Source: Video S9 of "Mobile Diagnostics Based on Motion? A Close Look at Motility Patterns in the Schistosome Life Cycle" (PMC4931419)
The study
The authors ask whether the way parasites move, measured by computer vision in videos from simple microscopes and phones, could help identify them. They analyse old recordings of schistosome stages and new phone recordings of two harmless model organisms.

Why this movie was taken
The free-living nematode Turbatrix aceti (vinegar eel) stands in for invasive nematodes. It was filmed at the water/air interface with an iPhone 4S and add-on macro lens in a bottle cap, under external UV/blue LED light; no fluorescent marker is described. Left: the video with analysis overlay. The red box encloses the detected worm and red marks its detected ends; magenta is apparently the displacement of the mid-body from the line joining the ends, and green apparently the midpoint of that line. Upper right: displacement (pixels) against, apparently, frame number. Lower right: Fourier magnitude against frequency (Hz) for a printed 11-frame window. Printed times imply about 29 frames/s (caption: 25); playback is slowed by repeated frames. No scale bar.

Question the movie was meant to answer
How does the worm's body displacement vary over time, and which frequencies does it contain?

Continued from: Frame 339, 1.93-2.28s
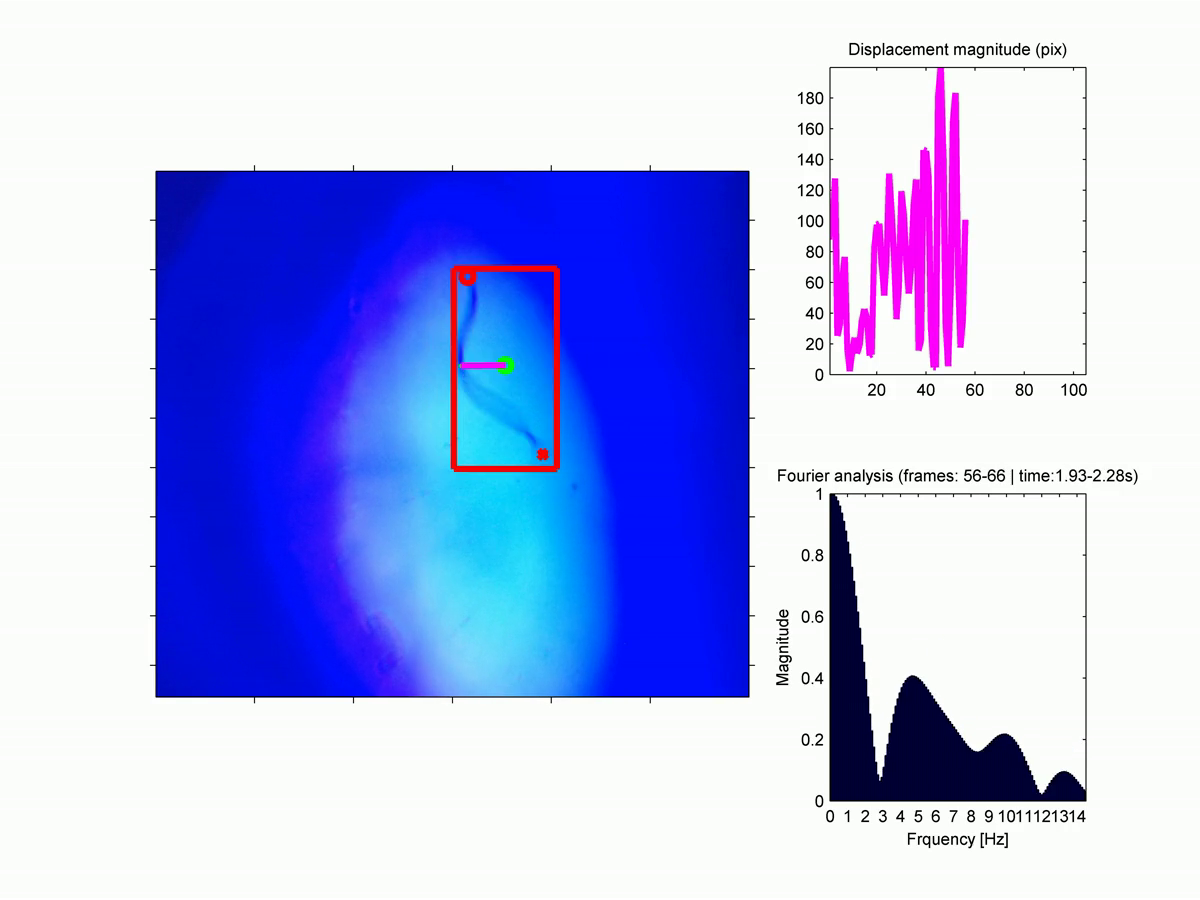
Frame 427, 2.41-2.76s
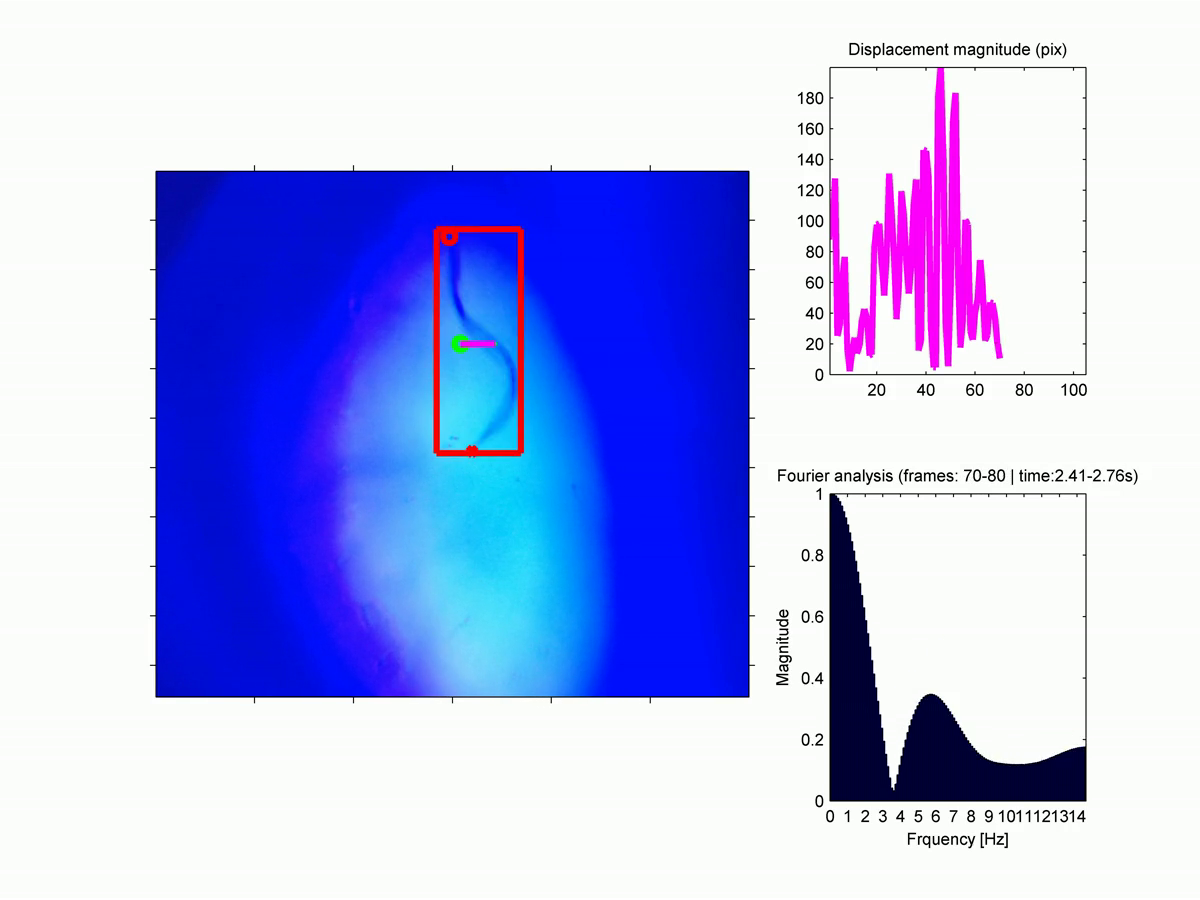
The worm keeps beating with the same head-to-tail wave, but the beats now carry it forward less. Its leading end has advanced only about a fifth of a body length in 0.48 s, against about two-fifths in the previous 0.52 s, and has now reached the dim margin of the lit area. In the latest cycle a mid-body bow slides tailward, an opposite bow replaces it, and the first returns after four to five frames, so the rhythm is still about 6-7 Hz. The motor pattern therefore seems intact while thrust is less effective; probably the wave slips more or drag is higher, perhaps near a wall or surface, though head swing blurs the comparison.

Trace peaks have shrunk from about 200 to 50 pixels, yet the body still bends deeply. Bows to one side do reach less far from the end-to-end midpoint, but an offset close to the earlier one reads about 11 rather than 100 because it lies on the other side. Muscle fatigue cannot be inferred.

The spectrum's 5.7 Hz peak shows no resolved change in rhythm.

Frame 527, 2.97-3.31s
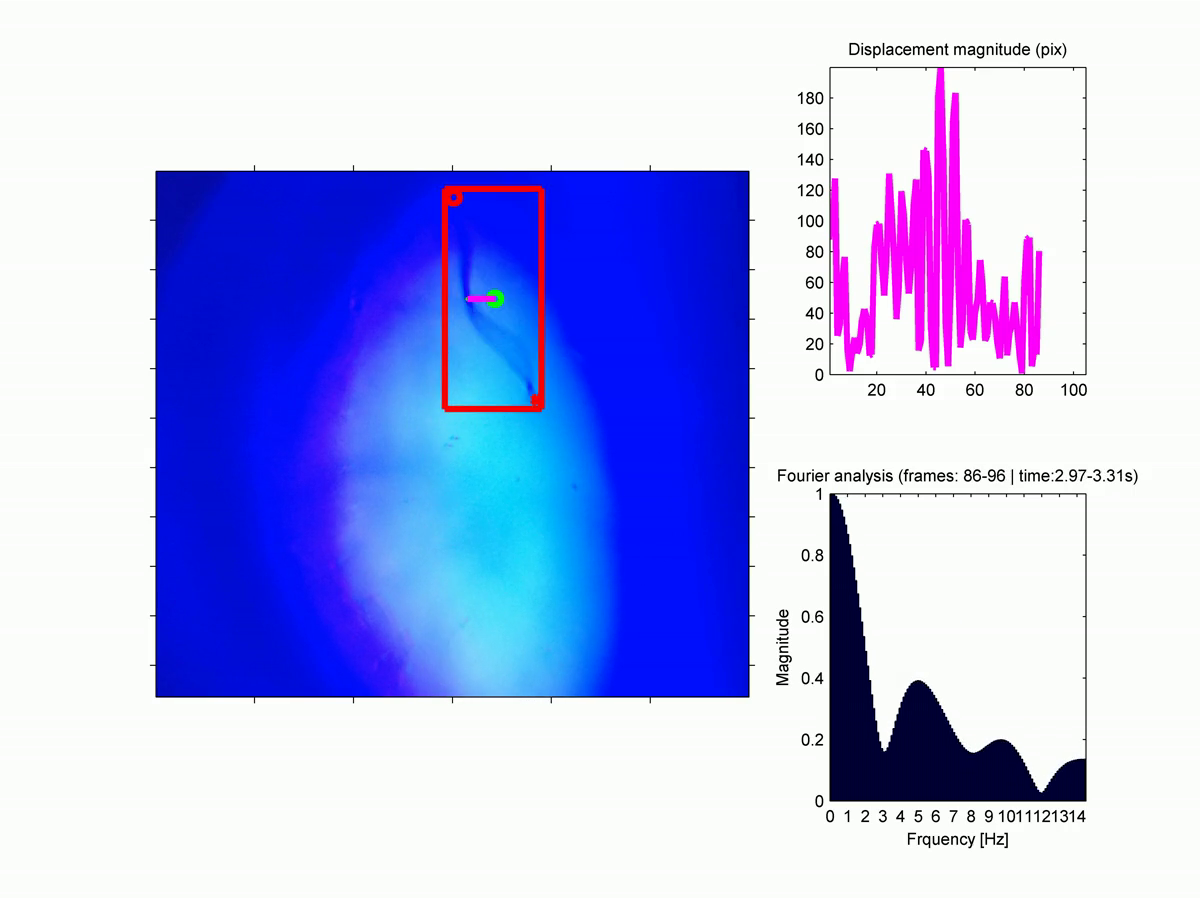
The worm is keeping its head-to-tail wave but still gaining little ground. Its head now fades into the dim margin, so the tail is the better guide: at matching phases of the beat it has advanced only about an eighth of a body length in roughly three beats. Progress is therefore low but no clearly lower than in the previous half second. In the latest cycle a bow to one side slides tailward, a deep opposite bow replaces it and travels down in turn, and the first returns after five frames, near 6 Hz. The alternating motor pattern is therefore intact. Greater drag near a surface or the liquid's edge could explain the low thrust, but the frames cannot test this.

Trace peaks have partly recovered from about 50 to 80-90 pixels, which further argues against simple fatigue. Shallower bows to one side read 80-90, while a deeper opposite bow reads only about 15, reinforcing the side-dependent baseline. With the head dim, its marked position and the offset measured from it are less certain.

The spectral peak is now at 5 Hz but was nearly 7 Hz four frames earlier, so no slowing is resolved; the smaller 9-10 Hz peak may be a harmonic of an asymmetric trace.

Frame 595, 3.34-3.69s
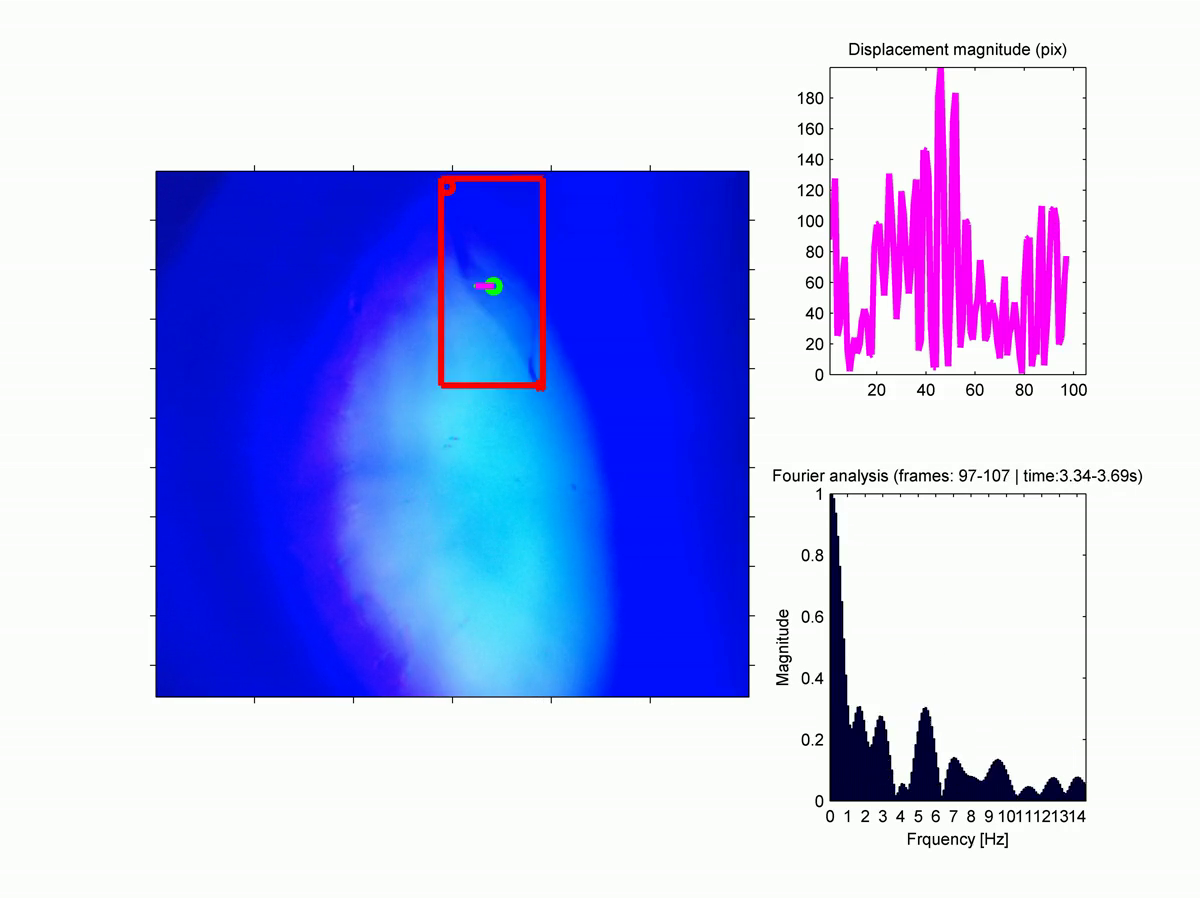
The worm is still beating and still creeping forward: over about two beats (0.37 s) its tail, the end that remains visible, advances by roughly a tenth of a body length. The leading end has faded into the dim area at the image border, so its marked position shows little about progress. The gain per beat is low but no lower than just before, so there is no sign of a failing swim. In the latest cycle a bow to one side straightens, a deep opposite bow replaces it and slides tailward within about two frames, and the first curvature then re-forms behind the head. The two muscle sides are therefore probably still alternating normally, so poor thrust more likely reflects slip or drag.

Bows to the first side reach about 110 pixels, but the deep opposite bow reads only about 20, again fitting a side-dependent baseline. One frame before the latest, the marked offset points away from the visibly bowed body, so that reading is a tracking error rather than a bend.

Just before this, the spectrum became far sharper than 11 frames allow, so it probably used a much longer stretch. Its strongest beat peak lies near 5.7 Hz with a lesser one near 5.2 Hz, which supports a stable beat, and the present 5.4 Hz peak agrees. The slower peaks at 1.6 and 2.8 Hz probably reflect drifting bend amplitude or tracking.

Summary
The tracked vinegar eel swims by passing alternating bends along its body. In nematodes generally, opposed dorsal and ventral muscles work against internal pressure and an elastic cuticle. In *C. elegans*, excitatory and inhibitory motor neurons produce the alternation, and inhibition is crucial when it is rapid (PMC7986531); *Turbatrix* is probably similar. Successive bends form behind one end and slide toward the other from 0.03 to 3.34 s, usually taking about 0.17 s per beat. The exception is a brief hold at about 0.28-0.38 s, when the visible body barely changes shape and one beat lasts about 0.28 s. I saw no reversal or sharp turn.

Progress varies more than rhythm. The leading end gains little ground from 0.03 to 0.76 s, while the rear is clipped by the image border. It then advances about half a body length by 1.41 s and two-fifths more by 1.93 s, opposite to the wave, so it is very probably the head. From about 2.1 s progress falls to less than half of that rate, then stays low without falling further, judged by the tail as the head fades into dim surroundings. Because the bending wave persists, this suggests slip, drag or changed bend shape rather than a failed motor rhythm.

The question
Displacement rises and falls rhythmically, usually every four to six frames, so the worm mostly beats at about 5-7 Hz. Over the whole clip the trace and the marked offsets both give about 5.6 Hz, matching the sharper late spectra (5.4-5.7 Hz). Peaks reach 180-200 pixels near 1.6-1.8 s and about 50 by 2.4 s, then recover to about 110.

The movie answers the frequency question fairly well, but amplitude only partly. The 11-frame spectra are coarse, and the kymograph shows their level near the beat frequency fluctuating about once per beat, so they depend on beat phase. Early clipping, a side-dependent reading and a lost head late on (with one offset plainly pointing the wrong way at 3.31 s) distort amplitude; the zero-frequency peak is probably mean offset.

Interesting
1. Speed does not simply follow bend size. The quickest progress, near 0.8-1.3 s, comes before the deepest bends (1.4-1.8 s), when the worm first slows and its beats lengthen to about 0.20 s. Deep bends may trade frequency and forward gain for sideways sweep. Confidence is low to moderate, with few beats at about five samples each. High-speed full-body curvature tracking in open fluid would test this.

2. Averaged over several beats at its faster pace, the worm gains only about a seventh of a body length per beat, with about one wave along its body. This means large slip. In thin liquid *C. elegans* instead uses a wavelength longer than its body (PMC4277086), so *Turbatrix* may run a shorter wave at a high rate. Confidence is moderate, since depth is unseen. Tracking both species in graded viscosity would test it.

3. The slowing near 2.1 s coincides with the head reaching the dim margin of the lit area. It might be responding to light, since *C. elegans* avoids short-wavelength light, particularly UV (PMC7755287), or meeting a wall or meniscus. Confidence is very low from one animal. Moving the light independently of the cap, with infrared imaging, would separate these.

